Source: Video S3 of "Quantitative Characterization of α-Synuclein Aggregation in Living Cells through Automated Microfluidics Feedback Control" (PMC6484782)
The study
The authors use budding yeast carrying human α-synuclein fused to GFP under a galactose-inducible promoter. A computer switches the medium between galactose (induces) and glucose (represses) to steer the protein level in living cells.

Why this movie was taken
Here the controller follows one randomly chosen cell, not the population average. The strain expresses the disease-associated A53T mutant. Target: 6 normalized units (n.u.) for 500 min, then 10 n.u. for 500 min. Top right: phase contrast; bottom right: α-synuclein-A53T-GFP in grey; the small red marker appears to mark the controlled cell. Left: plot of GFP in n.u. (orange, measured; dotted white, target; red line, a fixed level of 7.4 n.u. drawn by the authors). Vertical grey lines probably mark cell-cycle events, but this is not stated for the movie. Below: medium supplied (GAL or GLC). Cells grow as a monolayer in a microfluidic chamber at 30°C, 40× objective, one image every 5 min, -10 to 1000 min. No scale bar.

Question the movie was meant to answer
How do the amount and distribution of the GFP signal, and the division of the followed cell, behave under the two target levels?

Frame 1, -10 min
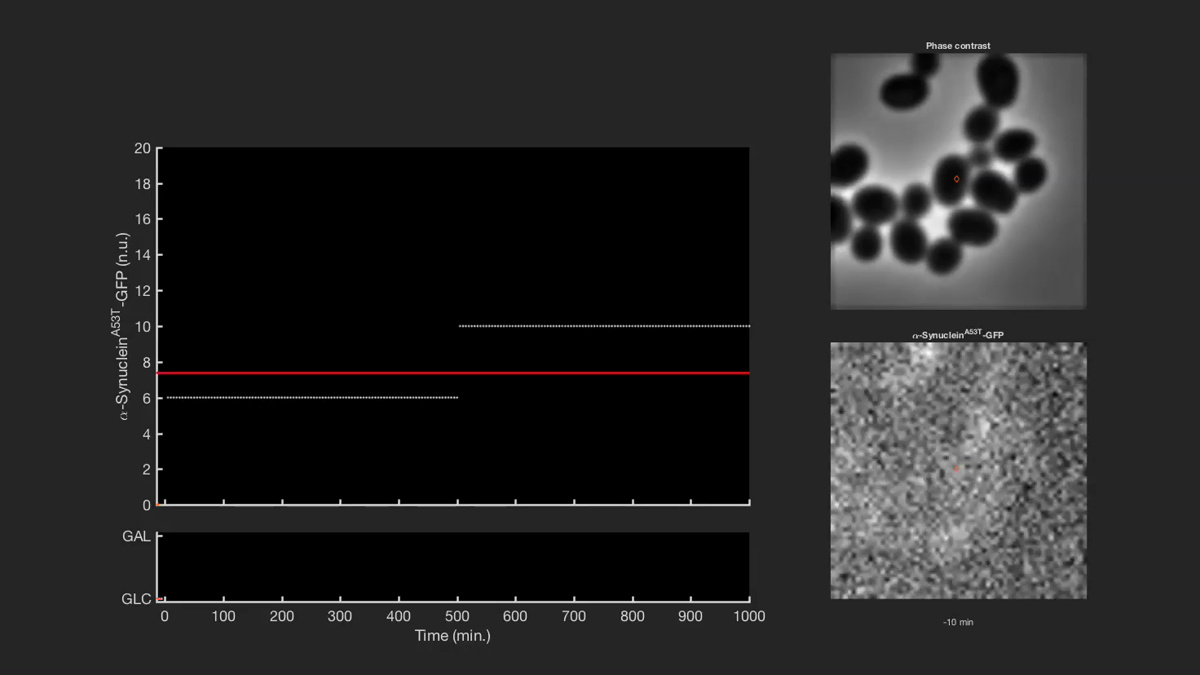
These budding yeast carry human α-synuclein-A53T-GFP under a galactose-inducible promoter, so the sugar they receive sets how much of it they make. In yeast generally, galactose frees the activator Gal4 from its inhibitor Gal80, while glucose shuts the GAL genes down, largely through the repressor Mig1. Glucose stops new synthesis but does not remove existing protein, which must be degraded or diluted as the cell grows and passes cytoplasm to its buds. Division is therefore part of the control loop as well as a readout of health. In other yeast studies, α-synuclein binds the plasma membrane through its lipid-binding N-terminal region and, at higher doses, gathers into cytoplasmic inclusions, often with disturbed vesicle traffic and slower growth. The two targets, 6 and then 10 n.u., lie on either side of the 7.4 n.u. line, which is probably an estimated inclusion threshold.

For now the promoter is off: the medium is glucose, the followed cell measures about 0 n.u., and the GFP channel shows mainly noise, its faint patches probably autofluorescence, with no membrane rim or focus. The small colony looks healthy, with smooth oval cells of mixed sizes. Small cells touching larger ones suggest recent budding, but one frame cannot show division rate.

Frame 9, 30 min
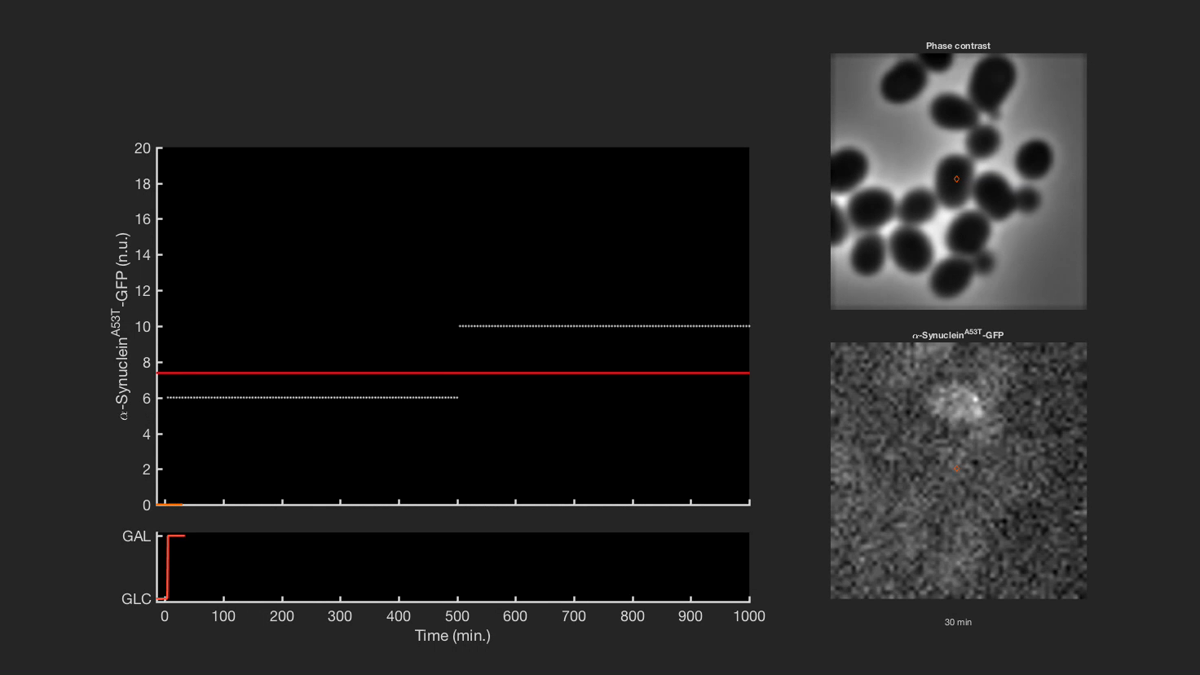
The controller has switched the medium to galactose at about 5 min because the followed cell sits far below 6 n.u., but this cell has not yet responded: it still measures about 0 n.u. and cannot be told apart from background. A lag is expected, since in yeast generally glucose-grown cells must first lose repression, take up galactose and release Gal4, then make α-synuclein and mature its GFP.

One neighbour, two cells away toward the top of the colony, rises above background by 25 min and stands out at 30 min. Its signal fills much of the cell with no clear rim or convincing inclusion. It may be an early inducer, showing cell-to-cell variability in GAL activation, although this is fast for glucose-grown cells and raised autofluorescence is also possible.

New small buds on other cells at the colony edge show that growth continues through the sugar change. The followed cell shows no clear new bud.

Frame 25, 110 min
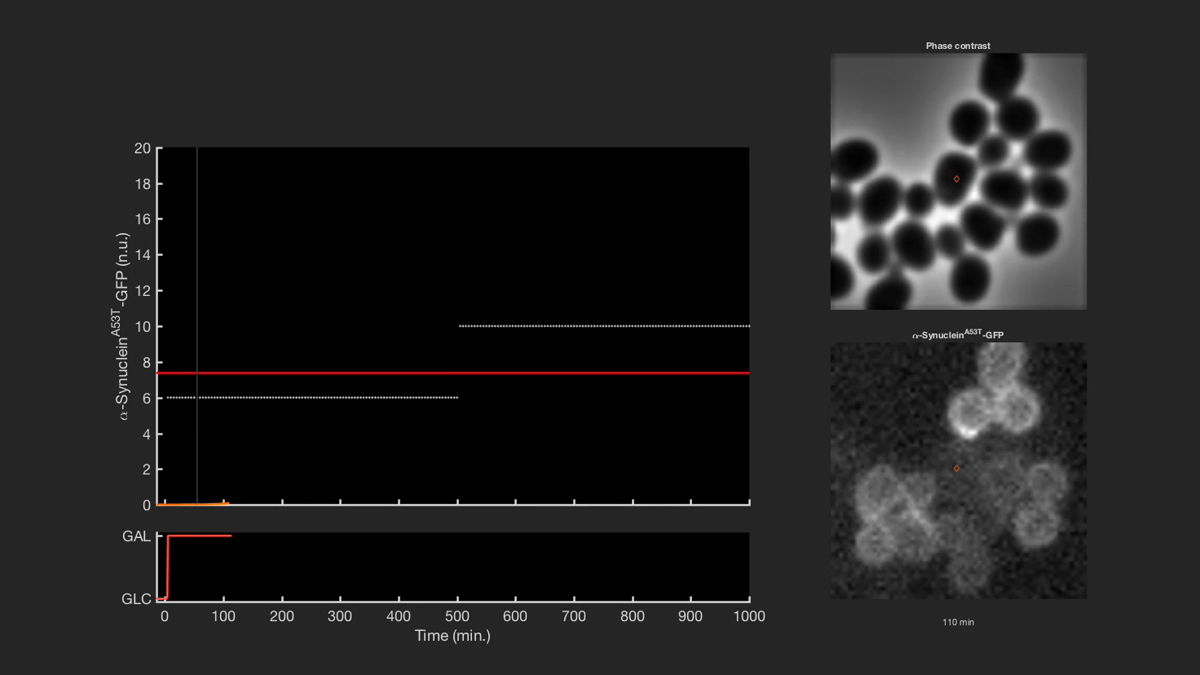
Galactose has now switched on α-synuclein-A53T-GFP in much of the colony, but not in the cell that matters to the controller. Several neighbours rise above background from about 50 min, and by 110 min many carry a peripheral rim with dimmer interiors, consistent with new protein binding the plasma membrane. The early bright neighbour leaves view between 45 and 50 min; the cell that touched it, faint until then, stands out next. This spread from cell to cell favours staggered induction over autofluorescence. A bright spot on one cell's edge is too isolated to call an inclusion.

Two buds on the colony's outer side have grown to nearly full size and show clearer rims than their mothers, perhaps because they formed mostly during induction.

The followed cell stays below about 0.1 n.u., so galactose continues. In other work, long growth in glucose makes GAL induction slow and very variable between cells (PMC5293160), and the neighbours are exposed to its dose regardless. The line near 55 min coincides with a tiny bud on the followed cell's flank, which enlarges through 110 min. In a companion movie with isolated cells, lines also come 5-15 min before a new bud is clearly visible, so they probably mark bud onset.

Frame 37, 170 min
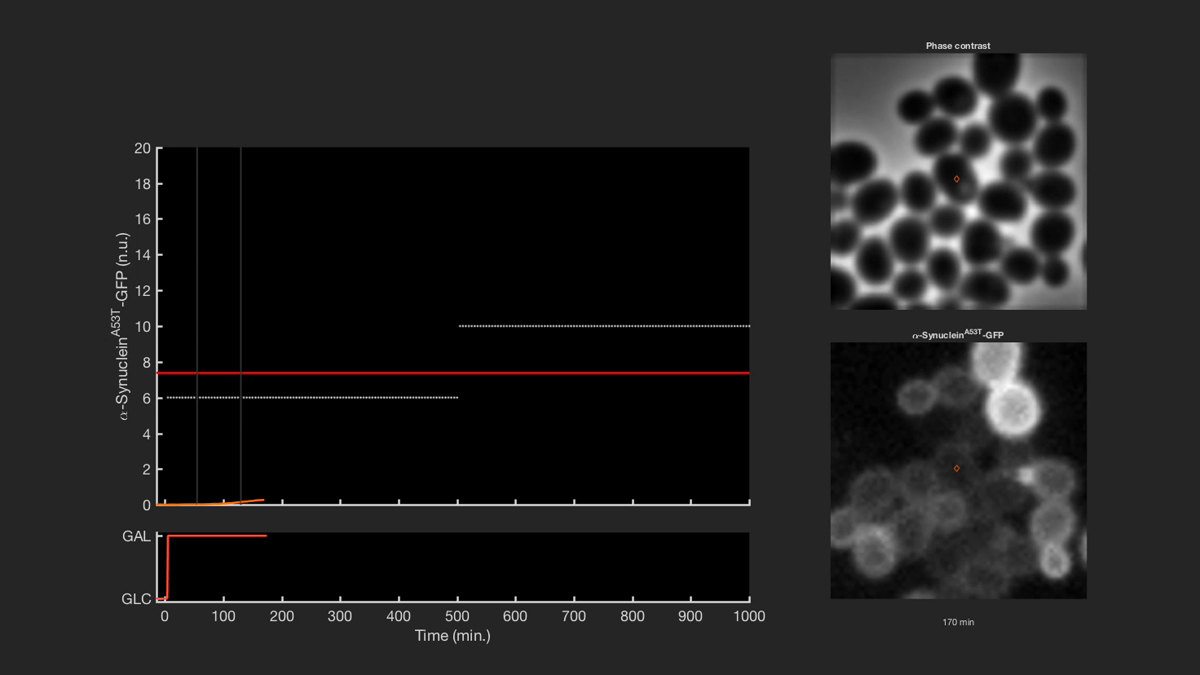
The colony keeps dividing while α-synuclein-A53T-GFP accumulates very unevenly, and the followed cell has only begun to respond. It creeps up to about 0.3 n.u. by 170 min, far below 6, so galactose continues. A second line near 130 min, about 75 min after the first, is followed by a new small bud near the same flank by 135-140 min. The cell is therefore probably still cycling, and each bud takes a share of its scarce protein.

The edge spot I saw at 110 min was a budding site, not an inclusion: a bud grew there and became a nearly full-sized cell. A lower outer cell repeats this, its spot at 140 min preceding a bud. α-Synuclein is probably enriched where secretory vesicles deliver new membrane; in other yeast work it colocalises with the vesicle protein Sec4 at the emerging bud (PMC12514572).

The first bud now outshines its mother, which favours transfer to the bud over equal sharing. The mother's large neighbour, similar at 110 min, has become far brighter without an obvious bud, perhaps because it synthesises faster or dilutes less. The overall dimming elsewhere may be display rescaling. One outer cell remains dark yet buds normally.

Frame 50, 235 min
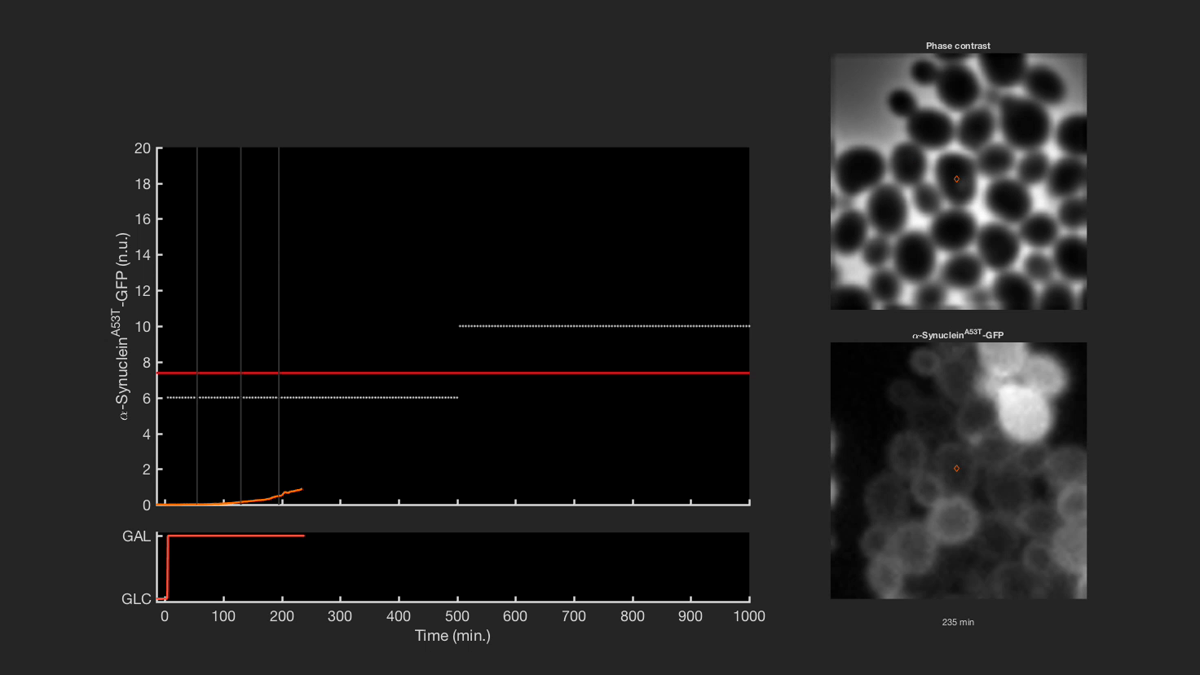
The followed cell is now accumulating α-synuclein-A53T-GFP faster than growth dilutes it: the level roughly triples, from about 0.3 to 0.9 n.u. Still far below 6, it keeps the medium on galactose. A third line near 195 min, about 65 min after the second, coincides with another small cell appearing beside the flank that budded before. It is probably the next bud, though it also touches a neighbour. Budding shows no sign of slowing at this low dose.

The very bright neighbour loses its rim contrast from about 190 min, its signal filling the cell. Excess protein may have outgrown membrane binding and stayed in the cytosol, though display saturation or focus could hide a rim. I see no convincing inclusion.

A cell beside it brightens from about 215 min, either a late inducer or its daughter; crowding prevents tracing. Elsewhere, new buds on the outer edge already carry the reporter, and the cell just below the followed one has enlarged with a clear rim, so membrane association and proliferation still coexist.

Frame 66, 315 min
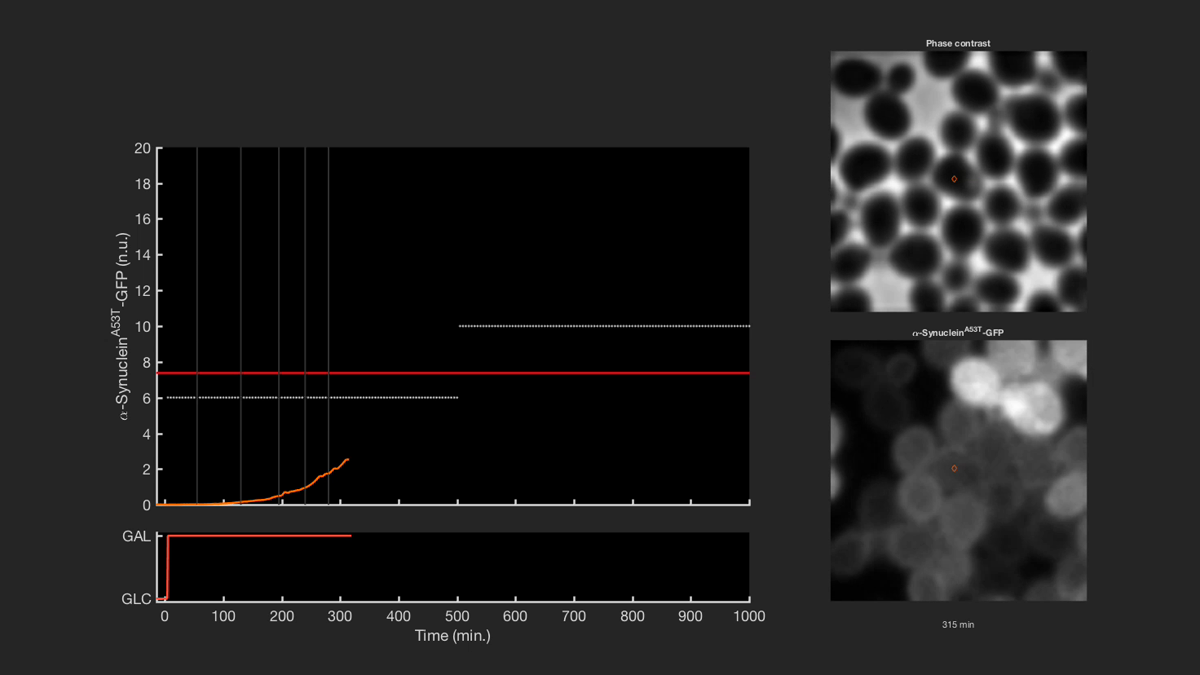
The followed cell is now well into induction: its α-synuclein-A53T-GFP rises from about 0.9 to 2.6 n.u., gaining protein at least twice as fast as before. In yeast generally, galactose induces its own transporter and sensor, and such feedback could explain the steepening climb. It is still far below 6, so galactose continues.

α-Synuclein gathers in a bright patch at the followed cell's flank by 235-240 min, and a small rimmed cell grows there by 250-260, probably its bud, again with the reporter marking the site first. This fits the line near 240. Another pale small cell appears in about the same place after a line near 280, once the colony has shifted. These gaps of only 40-45 min are shorter than the 70-80 min of a followed cell at similar levels in the companion movie, so one bud may belong to a neighbour.

Next to the very bright neighbour, a small cell lights up by 250 min and reaches nearly full size, as bright as that neighbour. It probably inherited protein as a bud. A bright patch on the neighbour's facing side by 315 min could be a new bud, overlap or an early inclusion. Rims elsewhere blur, possibly from focus.

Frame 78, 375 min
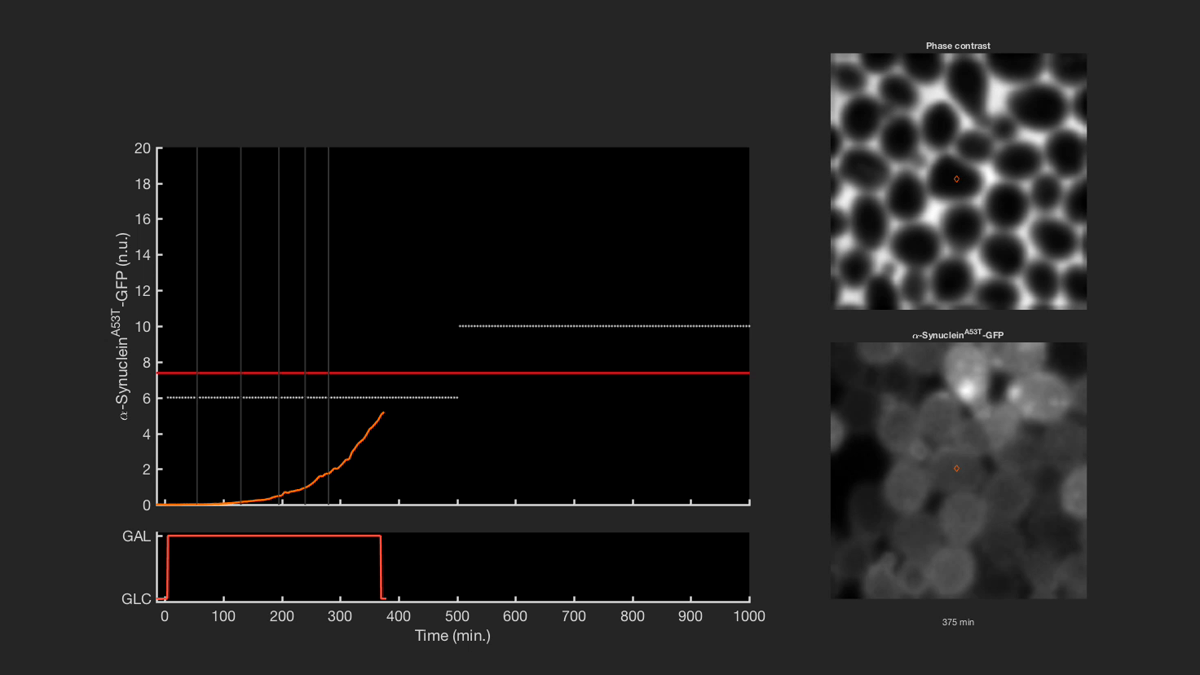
Α-Synuclein-A53T-GFP is now condensing into foci in the two brightest cells. The patch in the very bright neighbour sharpens by 325-335 min and persists at its edge, with smaller puncta elsewhere in the cell; its bright companion gains a focus by 345 min. I was unsure whether that patch was a bud, overlap or inclusion. Its position within the cell outline and the extra puncta now favour inclusions, possibly with clustered vesicles, since these cells carry the most protein. The companion becomes pear-shaped, with small cells nearby, so it may be budding.

The followed cell doubles its level, from 2.5 to about 5.2 n.u., without a convincing focus. The switch to glucose near 370 min, still below 6, suggests that the controller anticipates overshoot: existing mRNA and immature GFP should keep the signal rising. No line has appeared for about 95 min, longer than any earlier gap, while the cell has become broader and angular. Slower division is possible and would reduce dilution, but crowding or a missed event could explain this too.

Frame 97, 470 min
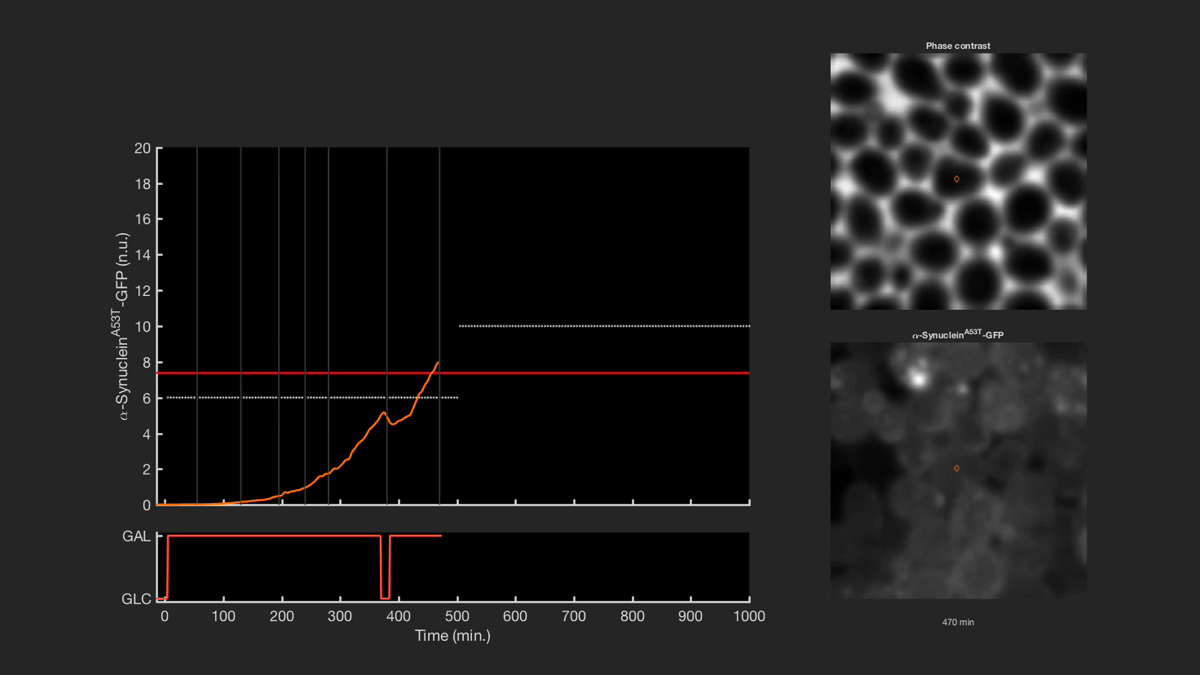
The followed cell has now passed the presumed inclusion threshold, near 455 min, without a convincing focus, though dim display could hide a small one. Its level falls about 12%, from about 5.2 to 4.5 n.u. by 390 min, recovers slowly, then climbs to 8. I expected no immediate fall after the glucose switch. A new line comes near 380 min, but a bud just emerging is too small to have taken that share; quick repression plus growth, or a shift in the measured outline, fits better. Galactose returns near 385 min and stays on above 6, suggesting that the controller anticipates the step to 10.

Another line near 470 min makes the last gaps about 100 and 90 min. This strengthens the case for slower budding, though crowding or the sugar switch could contribute.

The pear-shaped bright cell keeps its large focus for the whole interval, alongside distinct puncta. A small rimmed cell beside it, probably a bud, shows no matching focus at first, suggesting retention by the mother. The neighbouring bright cell's focus is gone by 390 min, so some foci may be reversible clusters or have left the focal plane.

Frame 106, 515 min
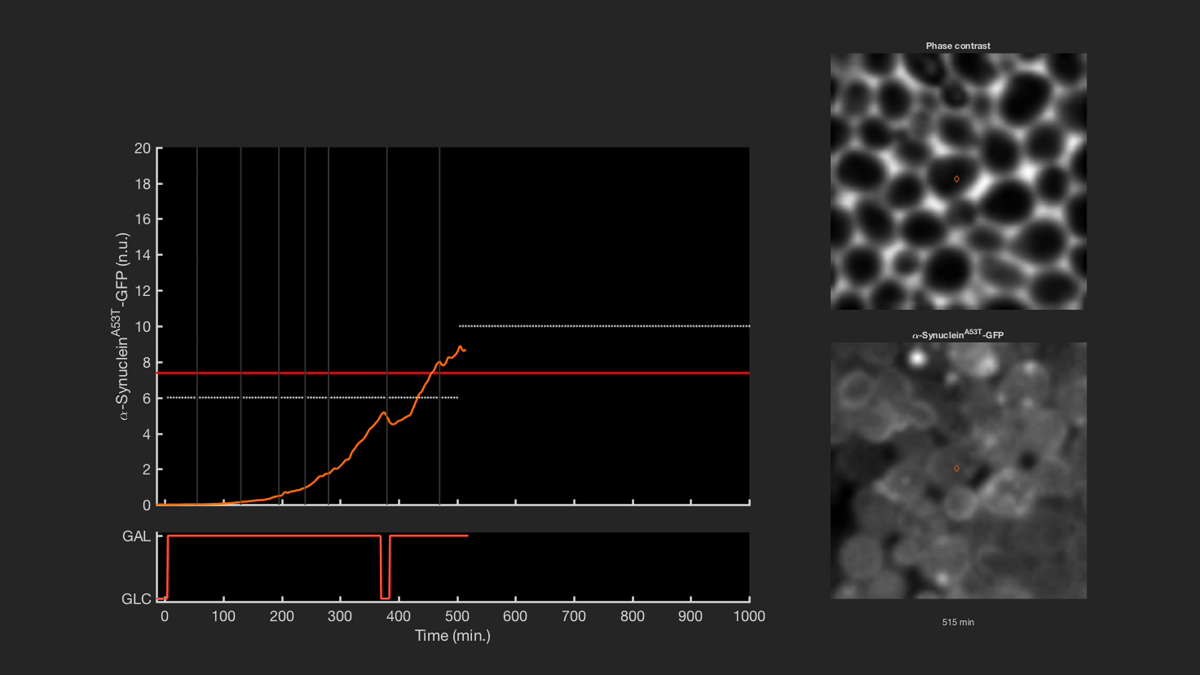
The neighbour with the largest α-synuclein-A53T-GFP focus probably dies here. Between 505 and 510 min its dark phase interior turns granular with a pale centre, and GFP around the focus falls from about twice the field's typical level to below it. The focus itself stays bright. Sudden loss of soluble protein fits membrane rupture, and it shows that the focus does not simply dissolve with the cytosol. The small cell attached to it changes in phase at the same moment while keeping its own punctum, as a mother and bud still sharing cytoplasm might. That punctum also weakens my case for strict retention by the mother. α-Synuclein toxicity is a plausible cause, but unproven.

The followed cell still gains α-synuclein, but much more slowly. It rises from 8 to a peak of about 8.9 n.u. near 505 min, then settles near 8.7, against a gain of over 3 n.u. in the previous hour. Synthesis presumably continues, since galactose stays on through the step to 10 n.u., so loss to growth probably offsets more of it. A small cell appears on its lower side by about 500 min and enlarges with a bright rim; its mother is unclear. The followed cell remains dim with no clear focus. Puncta now show in other rimmed cells, though display rescaling helps reveal them.

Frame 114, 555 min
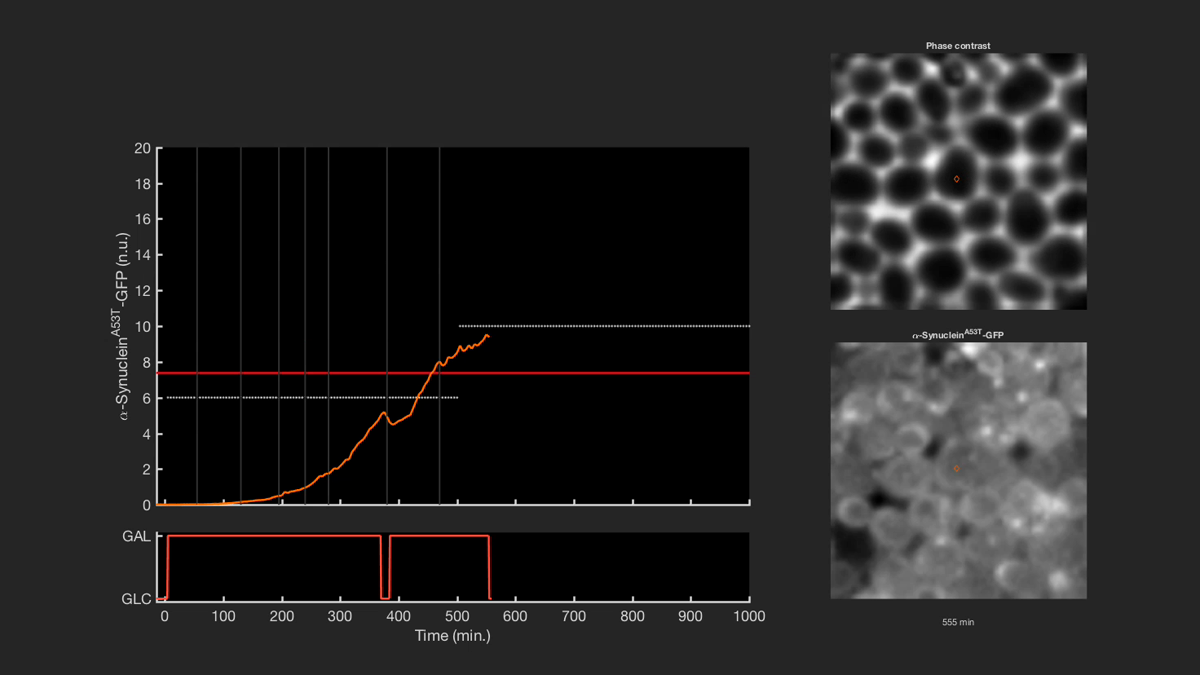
The followed cell makes α-synuclein-A53T-GFP only slightly faster than growth dilutes it. Its level hovers around 9 n.u. until about 540 min, then steps up to about 9.5. The medium returns to glucose near 555 min, still below 10, so the controller again seems to anticipate a further rise from existing mRNA and maturing GFP. No line has appeared for about 85 min, close to the last two gaps, so the slower rhythm probably continues. The cell still shows no convincing focus, well above the presumed threshold.

Its brighter lower neighbour, by contrast, holds several distinct puncta within its rim from about 520 min onward. Their persistence while the cell shifts and changes shape argues against noise and suggests inclusions or clustered vesicles, with membrane-bound protein still present. The small rimmed cell between the two keeps enlarging, but its mother remains unclear. Expression above threshold therefore does not guarantee visible foci. The late brightening across the colony is largely display rescaling, not a burst of synthesis.

